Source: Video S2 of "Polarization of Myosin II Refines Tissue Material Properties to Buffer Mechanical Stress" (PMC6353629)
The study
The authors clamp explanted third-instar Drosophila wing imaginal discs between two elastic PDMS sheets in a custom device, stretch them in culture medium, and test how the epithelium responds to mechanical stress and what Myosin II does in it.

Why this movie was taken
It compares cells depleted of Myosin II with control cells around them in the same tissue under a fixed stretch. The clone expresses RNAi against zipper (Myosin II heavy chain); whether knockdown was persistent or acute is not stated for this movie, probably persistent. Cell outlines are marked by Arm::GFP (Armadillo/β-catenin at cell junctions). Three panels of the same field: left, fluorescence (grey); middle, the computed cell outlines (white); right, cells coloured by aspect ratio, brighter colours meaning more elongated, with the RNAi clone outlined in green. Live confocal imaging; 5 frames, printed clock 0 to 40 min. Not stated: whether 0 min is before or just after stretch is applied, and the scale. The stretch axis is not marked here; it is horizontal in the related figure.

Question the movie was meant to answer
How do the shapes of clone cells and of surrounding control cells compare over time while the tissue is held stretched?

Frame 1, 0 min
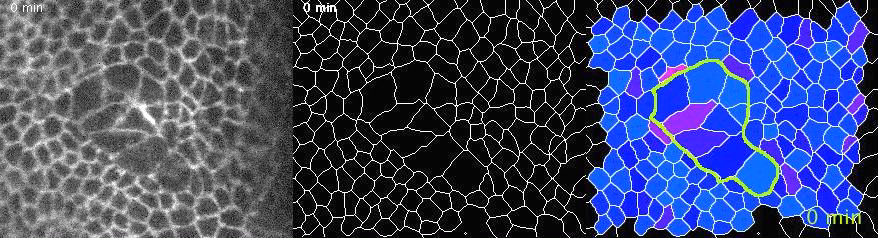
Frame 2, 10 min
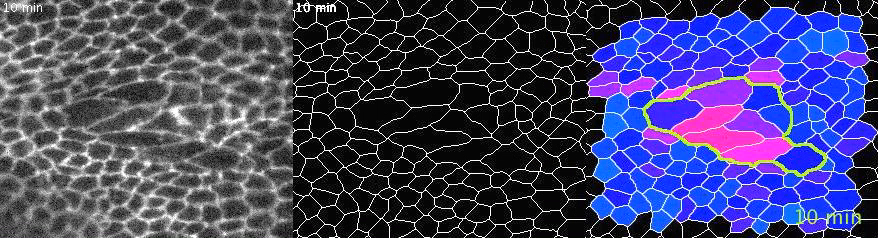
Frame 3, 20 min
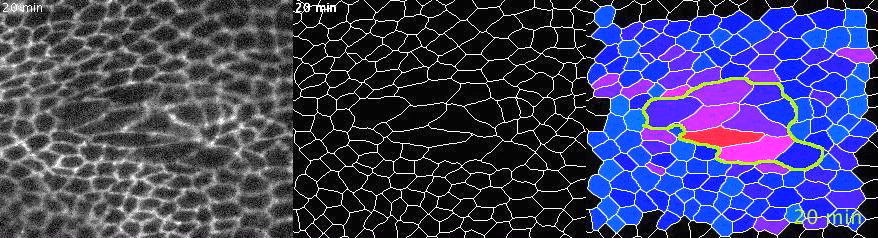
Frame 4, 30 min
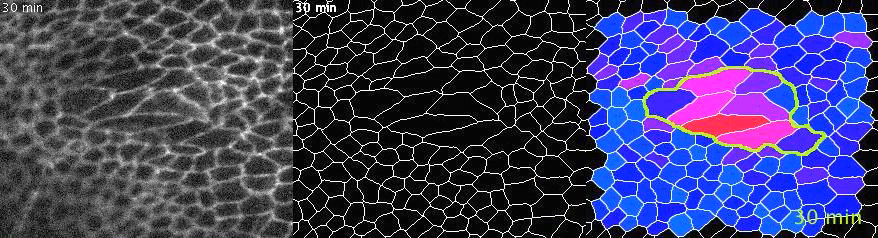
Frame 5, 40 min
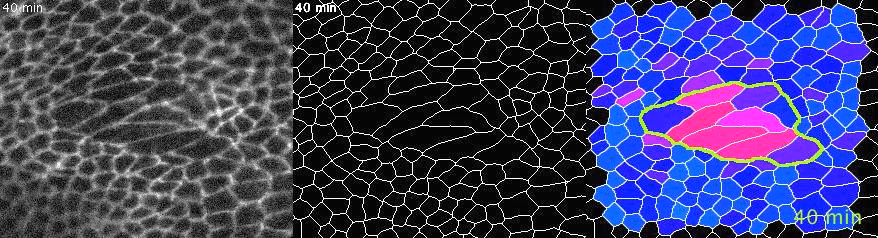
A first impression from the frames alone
Clone cells keep gaining aspect ratio by thinning, not by the patch lengthening: they may be squeezed by recovering neighbours. Seen: between 20 and 40 min mean clone aspect ratio rises from about 2.5 to 2.9, while the clone keeps nearly the same length along the stretch axis and looks narrower across it. Controls ease back by about 4% over the later part of the movie. Established: neighbouring epithelial cells share load through adherens junctions, and actomyosin resists apical spreading. Inference: the late change may not be creep under axial pull. Controls that round up need to widen across the axis, and could compress the weaker clone laterally. The same apparent yielding would then come from myosin activity outside the clone, so it would be non-autonomous. Clone tilt, focus drift and the border notch at 20 min all affect apparent width.

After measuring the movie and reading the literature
Myosin-poor cells elongate late; sideways squeezing not shown
In one wing disc held stretched, six of nine cells lacking Myosin II became more elongated between 20 and 40 minutes while their patch kept its length, but the normal cells beside the patch did not clearly widen, so the idea that they squeezed it is not supported.

Untested first: there is no force reading, no disc in which every cell lacks Myosin II, no relaxation of the controls and no second clone. Everything below is one patch of nine cells in one disc.

The reader saw clone cells gain aspect ratio from 20 to 40 min without the patch lengthening, and proposed that recovering neighbours squeeze it sideways.

The gain is present but modest. Six of nine cells rise and two fall; the mean goes 2.58 to 2.95, paired p=0.098. From 10 to 40 min eight of nine rise, p=0.012. No group of nine adjacent controls rose as much, though groups overlap. Patch length and area are flat.

"Thinning" is only partly right. Seven of nine cells lengthen and six of nine thin, at unchanged mean area. Across the stretch axis five of nine become wider, because they tilt. Patch height falls 11%, but with rotation removed the short axis falls 4.4%. Centroid strain does show the clone narrowing, 0.919±0.030, rare among control groups.

The squeeze needs flanks that widen. The northern band does not (1.003±0.017). The southern band does (1.055±0.013), more so near the clone. Two checks weaken this. About 10% of equal-sized control groups widen as much, the highest ones also in the south. And the southern cells themselves do not clearly widen: 17 of 31 wider, mean +0.017±0.028. The band gains what the clone gap loses, but constant total height forces that. Part of the south also defocuses at 30 min. The squeeze is therefore not supported, though not excluded.

The paper already reports late clone elongation with recovering neighbours, and already blames the neighbours: they contract and pull the clone along the axis. Its Fig S1G plots in-series neighbours only; their recovery is marked significant, the clone's late rise is not. Fig 1I, apparently this clone, has a longer outline at 40 than at 5 min. In the movie length is flat from 10 min on, so lengthening probably ended by then (inference). The left in-series band does shrink, but the right one grows and the whole field shortens; the clone does not lengthen.

What remains is a small caution: in this clone, late aspect-ratio gain is not patch lengthening. Measuring patch length, width and parallel flanks in the authors' other persistent clones would decide whether that holds.

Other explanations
Readings overlap, so the figures need not sum to 100%.

1. The paper's series model: in-series neighbours contract and pull the clone longer. About 30% for 10-40 min in this clone. For: left band shrinks 35.6 to 31.6 px from 20 to 40 min; the paper has n=3 discs; Fig 1I, apparently this clone, has a longer hand outline at 40 than 5 min (about 13% by eye). Against: patch length does not rise from 10 to 40 min; right band grows 26.9 to 28.5 and the left loss appears as a shorter total, 248.5 to 243.3 px.

2. Cell-autonomous creep at constant area. About 20%. For: 7 of 9 cells lengthen, area constant. Against: the patch does not lengthen.

3. Tilt, focus, tracing. About 60% for most of the apparent narrowing (height -11% against -4.4% with rotation removed); about 20% for the aspect-ratio rise. Against the latter: leave-one-out, raw re-segmentation.

4. Neighbour exchange inside the clone. About 5%. Contacts nearly constant: one lost by 20 min and back at 40, one new at 40.

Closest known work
PMC6353629 (source; opened): nearest. Same late clone elongation, same control recovery, same non-autonomous cause. Differs: axial pull, no patch-width or flank data. Left as new: only that this one patch does not lengthen from 10 to 40 min; the lateral squeeze is not established.

PMC11081494 (passages read): embryo ectoderm deformed by pull of invaginating mesoderm; same kind of passive deformation by neighbours, but different tissue, and a pull.

PMC6589077 (passages read): leg-disc peripodial epithelium under tension, uncoupling from matrix; not about clones.

PMC10357031, PMC3808387 (openings only; not opened): Myosin reduction in wing-disc clones; stretched wing disc.

Eight searches showed no report of a lateral squeeze of a Myosin-poor clone during a hold.

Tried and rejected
- Clone outline detection failed once (broken loop), fixed in a check.
- Patch height as a width measure: rejected, patch rotates 7 deg.
- Southern band widening as evidence for squeeze: downgraded after comparison with control groups of equal size and after cell-shape counts.
- Height balance between clone gap and southern band: rejected as causal evidence, total height is fixed.
- Single-cell tracing error as whole cause of the rise: rejected by leave-one-out.
- Neighbour exchange: rejected, contacts nearly constant.
- Southern clone-edge chord (138.6 to 134.4 px): does not lengthen, but the 20-min notch makes it unreliable.
- mmc4 as no-clone hold control: stretch keeps increasing.

